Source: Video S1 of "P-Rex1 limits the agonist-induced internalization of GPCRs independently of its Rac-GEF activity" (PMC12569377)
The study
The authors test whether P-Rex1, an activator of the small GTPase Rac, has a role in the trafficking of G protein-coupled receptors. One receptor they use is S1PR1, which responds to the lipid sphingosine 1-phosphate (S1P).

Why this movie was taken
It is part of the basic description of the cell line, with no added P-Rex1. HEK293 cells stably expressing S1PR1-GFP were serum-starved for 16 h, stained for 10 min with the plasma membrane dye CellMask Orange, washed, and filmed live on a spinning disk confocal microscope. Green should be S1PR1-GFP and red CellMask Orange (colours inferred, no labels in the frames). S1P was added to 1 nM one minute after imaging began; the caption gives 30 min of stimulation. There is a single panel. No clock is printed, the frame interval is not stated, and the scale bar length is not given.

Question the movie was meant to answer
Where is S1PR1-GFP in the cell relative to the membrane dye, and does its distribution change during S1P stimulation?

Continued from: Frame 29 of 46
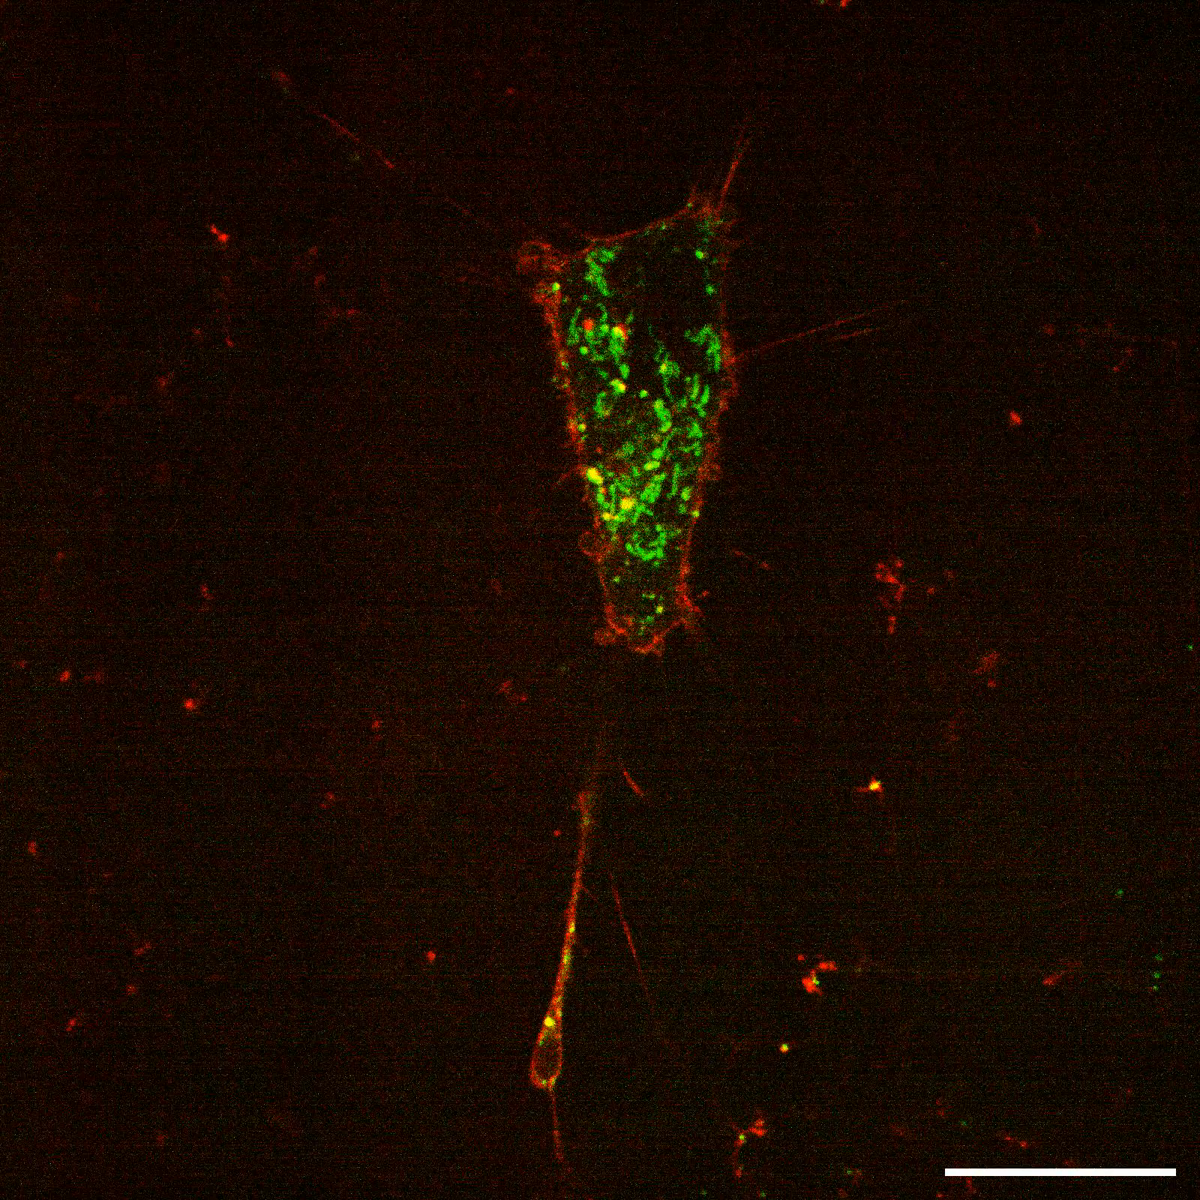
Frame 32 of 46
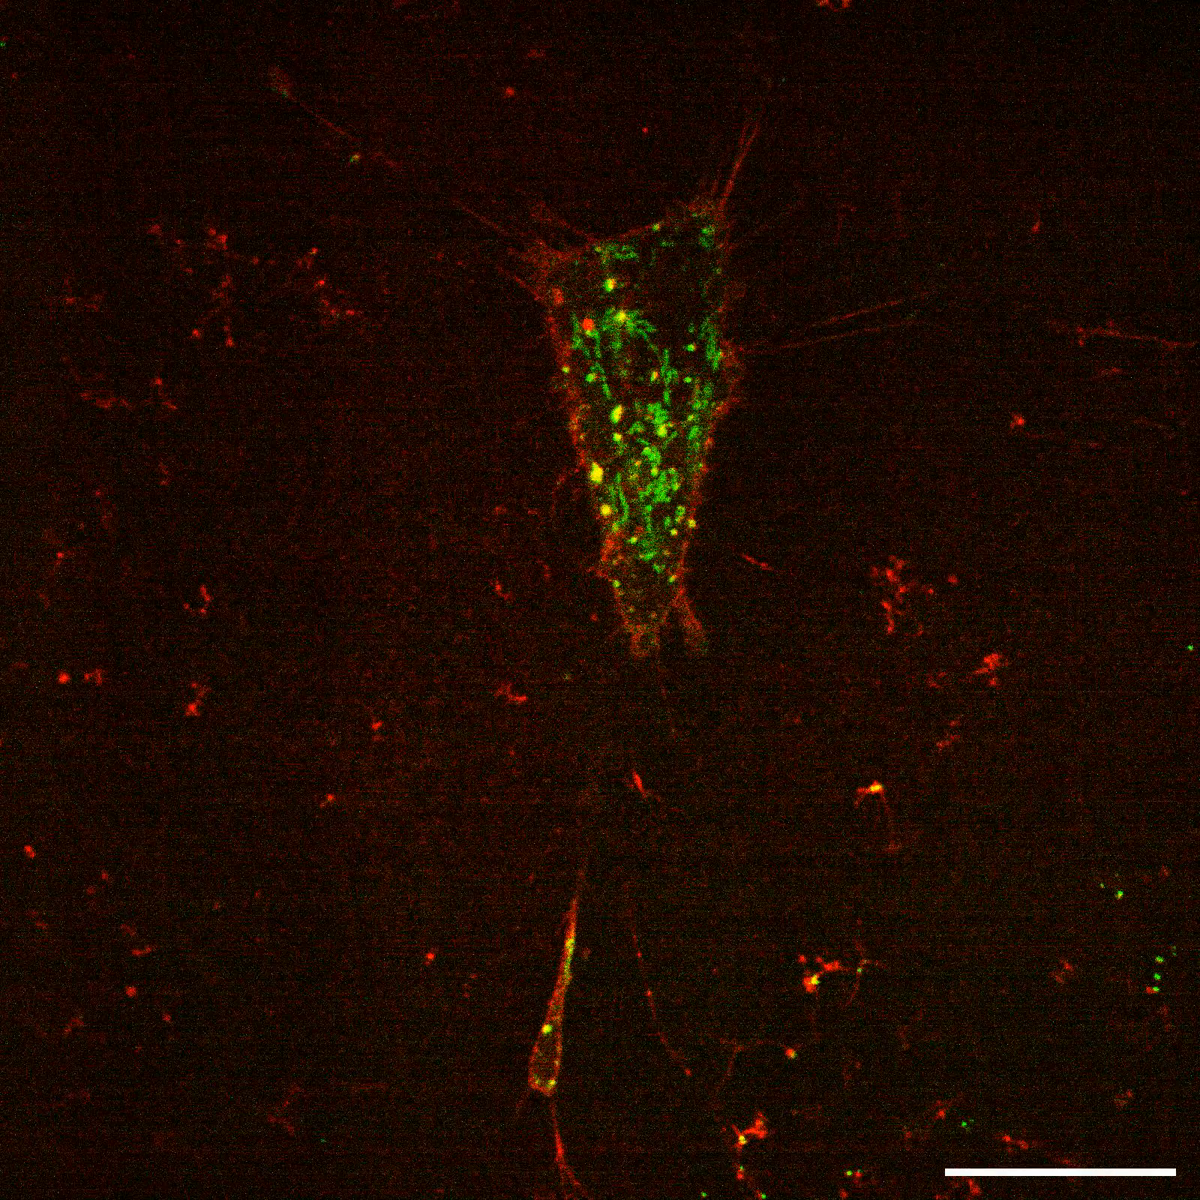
S1PR1-GFP stays in a steady set of dye-carrying endosomes at probably about 19 minutes of S1P. Rounded dual-labelled vesicles stand out along both flanks, among the rods and toward the upper edge as the plane drops and substrate strands sharpen, but their number fluctuates within the range already reached. Loss to degradation or return to the surface must therefore be slow or matched by further delivery, and the rim remains receptor-poor.

The large flank endosome persists, while two smaller ones beside it give way to one rounder body, through fusion, tethering or one leaving the slice. Next to the anchored CellMask-rich spot, the endosome with offset labels now looks evenly dual-labelled, arguing against stable sorting domains. A second dye-rich, receptor-poor spot now lies near the upper corner, perhaps membrane folded in as the edge crumpled. The rods are thinner but remain mostly dye-poor.

The narrow end loses its rounded lobes and becomes a forked margin with a trailing fibre, quickly at first and then steadily. Bleb retraction around adhesions could do this, but the lower plane probably reveals much of it.

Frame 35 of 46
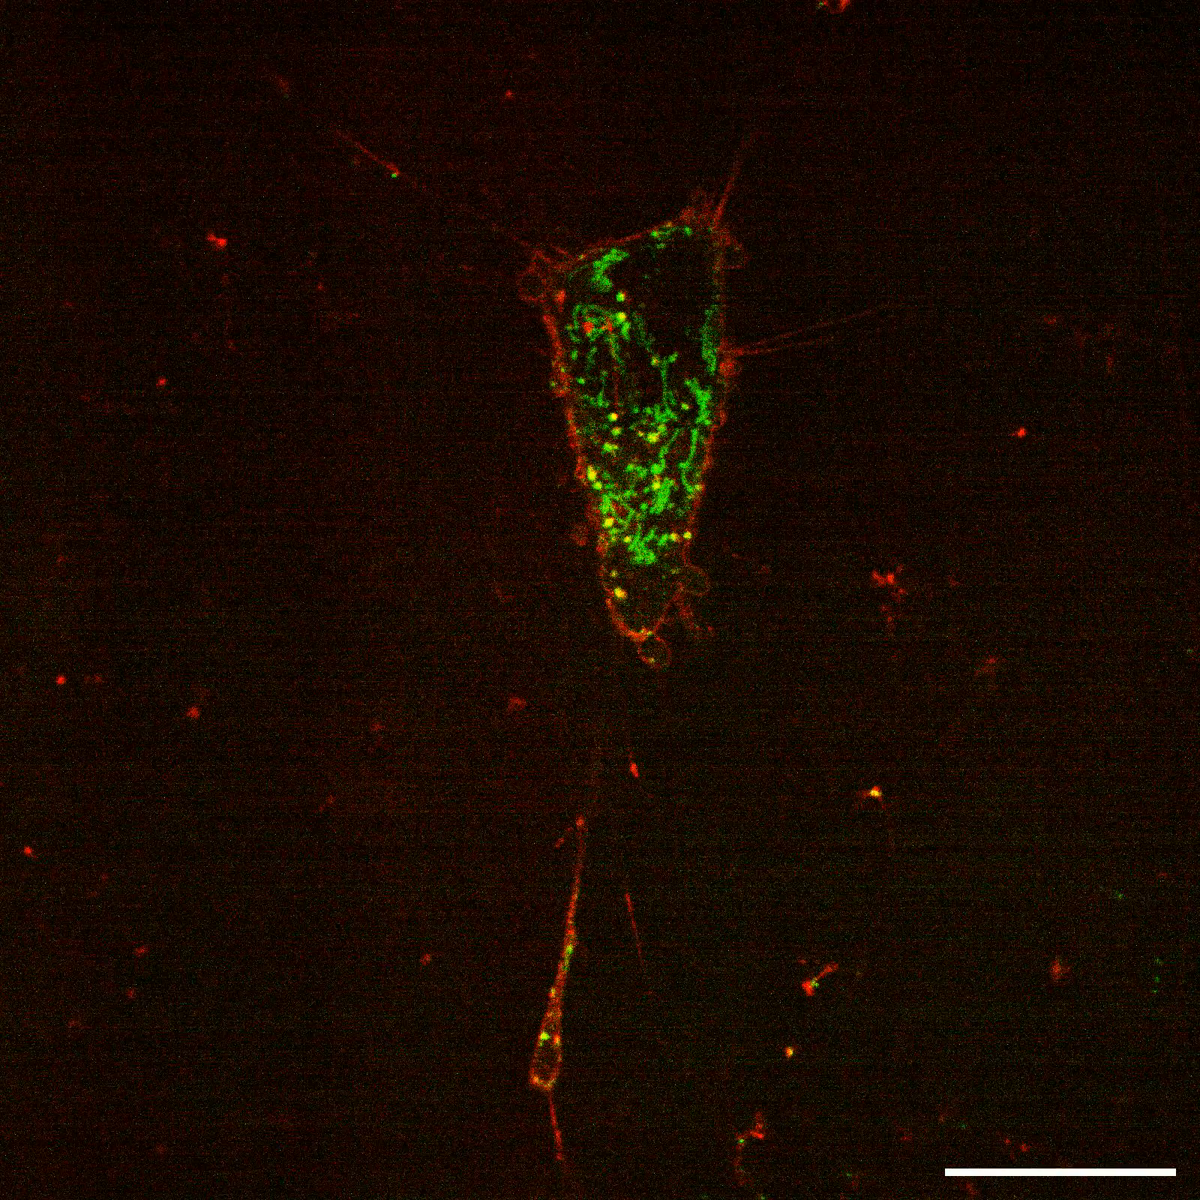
S1PR1-GFP remains with dyed membrane in endosomes at probably about 21 minutes of S1P, with no sustained change in their number. As the plane climbs, fewer stand out along the flanks, which suggests that some sit near the ventral membrane. The holding phase remains plausible. The large flank endosome shrinks and then resolves into a close pair, through fission, separation of tethered vesicles or a higher slice.

The dye-poor receptor rods now look like longer, winding tubules and largely exclude CellMask, so limited mixing persists. End-to-end joining, stretching or sampling a slice in which they lie flat could each produce this. The sharp rim stays receptor-poor, with no clear sign of receptor returning to the surface.

Blebbing continues: a lobe swells on one flank and then flattens, while hollow lobes appear at the narrow end, neck and upper corners. The higher plane may reveal some of these. The distal process now extends farther toward the body as a faint strand, again favouring an arched connection.

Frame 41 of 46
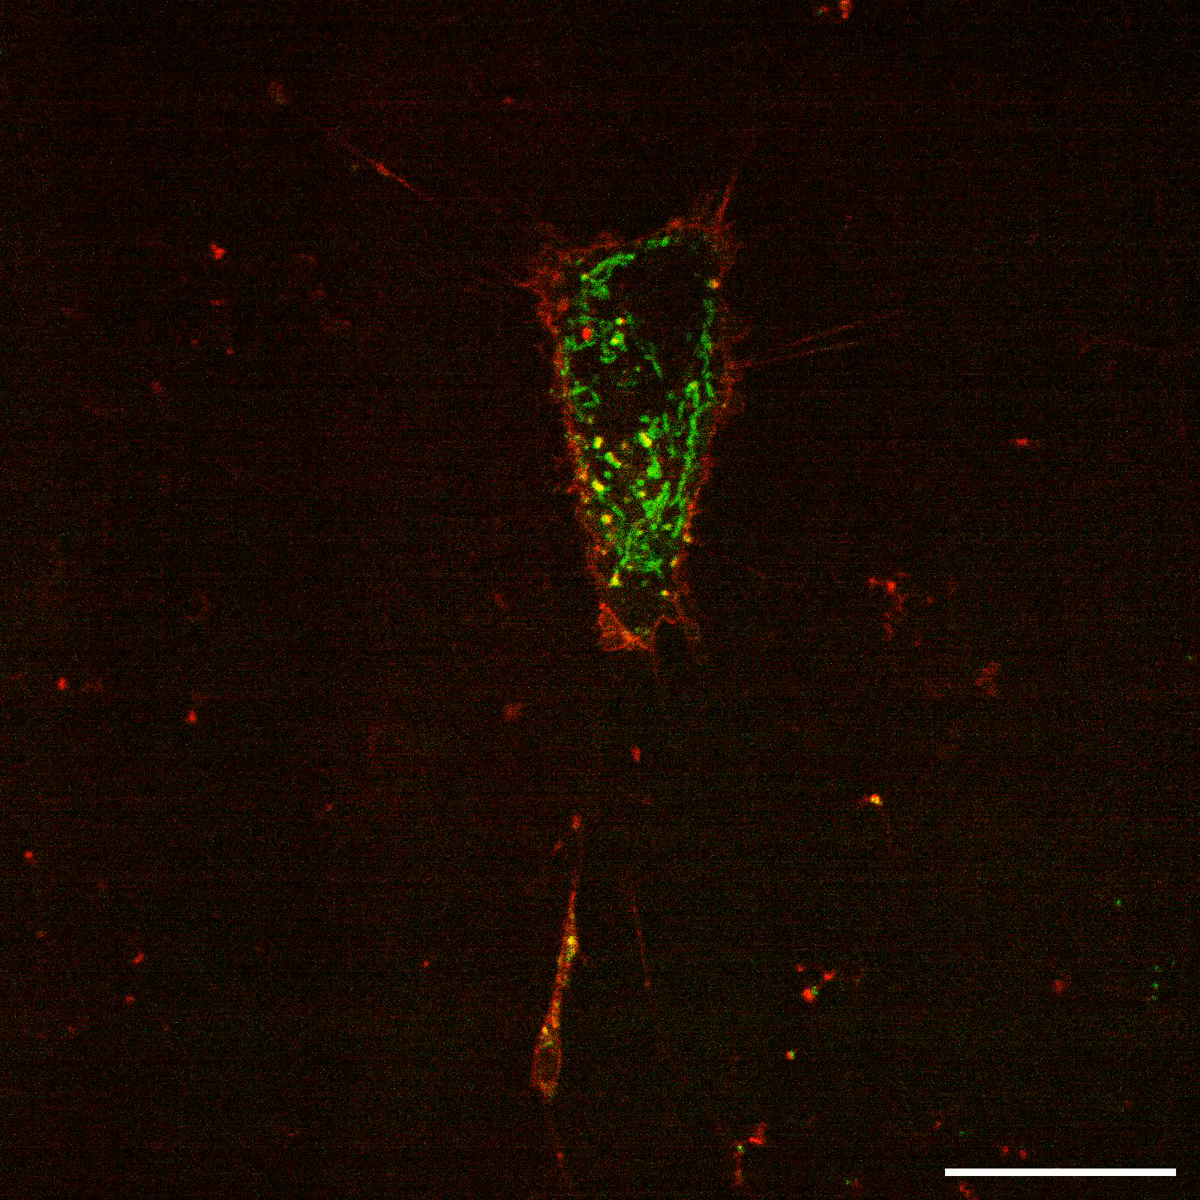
S1PR1-GFP stays with dyed membrane in endosomes about 26 minutes after the probable S1P addition, and the rim remains receptor-poor, so surface receptor shows no clear recovery. The endosomes beside and within the store hold roughly steady in number, while the largest bodies look smaller than a few minutes earlier. Division, dispersal of tethered groups, general dimming or the higher plane could each explain that, and none suggests continuing fusion. The anchored CellMask-rich spot has gained no clear receptor.

The dye-poor rods draw into a long strand along the flank beside the probable nucleus and an arc at its upper border, probably following microtubules. They clear from mid-body, leaving a second receptor-poor area, perhaps more nucleus or a large vacuole entering this slice.

The rounded tip bleb collapses early, and the narrow end becomes a forked, then folded, dye-rich margin. Small lobes and spikes now roughen both flanks and the upper corner, suggesting slack surface membrane thrown up by continuing contraction and bleb retraction.

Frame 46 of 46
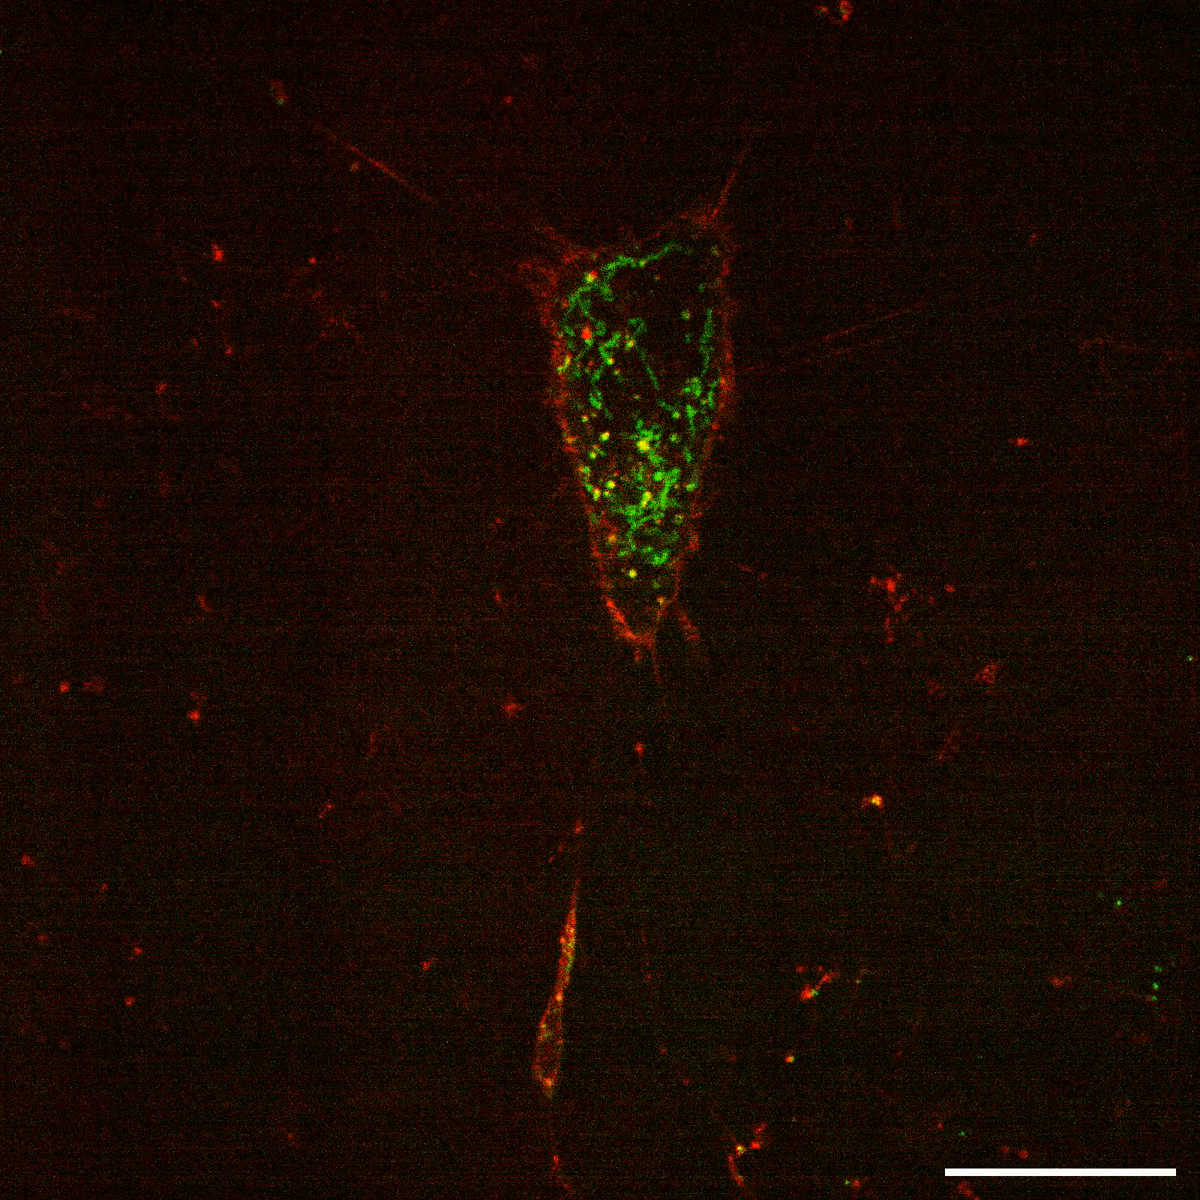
S1PR1-GFP ends the movie mostly inside the cell, with no visible return to the CellMask-dominated rim about 30 minutes after the probable S1P addition. The rim still carries only about half its starting receptor relative to dye. Endosomes carrying receptor and dyed membrane persist in and beside the store, mostly as small, scattered bodies. Receptor signal in the whole cell is dimmer than earlier; bleaching probably accounts for much of this, because receptor-bearing debris on the substrate has dimmed too, so degradation cannot be read from it. The anchored CellMask-rich spot still lacks clear receptor.

The dye-poor rods remain distinct, but their long strand beside the probable nucleus gradually thins and breaks up, while the upper arc persists. Rearrangement, focus and bleaching could all contribute. Small spots now enter the receptor-poor mid-body area, making a fixed vacuole less likely.

The narrow end draws from a folded margin into a tapered tip, leaving a separate dye-rich spur, probably an adhesive remnant. Overall, the movie supports net receptor uptake that began only after S1P was probably added, although one cell without a vehicle control cannot exclude other triggers.

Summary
S1PR1 senses extracellular S1P at the cell surface. In other work, agonist binding leads to arrestin recruitment, clathrin-mediated uptake and then recycling or degradation. S1P was probably added during two blank frames (7 and 8), where the field also jumps. Times assume the frames after them span 30 min; the caption's one-minute baseline would not fit six frames at that spacing, so they are rough.

Before S1P (frames 1 to 6), S1PR1-GFP lined the plasma membrane with CellMask and also filled a large, dye-poor store. Its ratio to dye at the rim was roughly stable. From frame 10 to frame 15, probably about 2 to 6 min after addition, the rim lost about half its receptor relative to dye. Dual-labelled endosomes inside the cell roughly doubled by frames 12 to 14, so receptor and dyed membrane had probably entered together. The distal process, too, gathered its receptor into endosomes. Thereafter endosome number and rim receptor held roughly level to frame 46. Most of the older store stayed dye-poor.

Meanwhile the cell began to bleb in the first image after the gap (frame 9), recoiled at one upper corner between frames 21 and 22, and narrowed, probably through actomyosin contraction. Repeated focus changes limit comparisons of brightness and endosome number.

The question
S1PR1-GFP starts in two places: at the plasma membrane, overlapping CellMask, and in a large internal store that mostly lacks dye (frame 1). Its distribution does change. The rim loses receptor and dual-labelled endosomes appear inside (frames 12 to 19), with no visible reversal by frame 46. Frames 1 and 19 show this best because the outline is fairly sharp in both. The six stable frames before addition favour S1P as the cause. Bleaching is unlikely to explain the loss, because receptor on substrate debris did not dim over the frames in which the rim fell, though it did later. A companion movie of S1PR1-GFP cells (mmc3) behaves similarly: vesicles stay level before its blank frame, then rise and plateau. Still, this is one cell with no vehicle control, and continuing dye uptake could label older receptor vesicles.

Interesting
This cell starts with an unusually large dye-poor store; the cells in mmc3 start with few vesicles. The store already includes short rods before S1P (frames 4 to 6) and looks like winding tubules late (frames 35 to 46). Tubulating recycling endosomes, lysosomes or light stress could explain this. I am fairly sure of the appearance, but not of the compartment or cause. Rab11, LAMP1 and mitochondrial markers, with and without S1P and at lower light dose, would test this.

One CellMask-rich, receptor-poor spot near the upper flank keeps its place on the substrate from frame 4 to frame 46, through the field jump and the corner's recoil. It was there before S1P, so it is probably anchored membrane or shed material at the underside, not an endosome that sorted receptor away. I am fairly sure that it is anchored, not what it is. A z-stack and a fluid-phase dextran would show whether it lies inside the cell.

The cell blebs just as S1P is probably added, before most receptor leaves the rim. Rho signalling through other S1P receptors, the disturbance of addition or phototoxicity could drive this; the shape change is clear, the cause is not. Vehicle controls, S1P2 and S1P3 antagonists and ROCK inhibition could separate them.

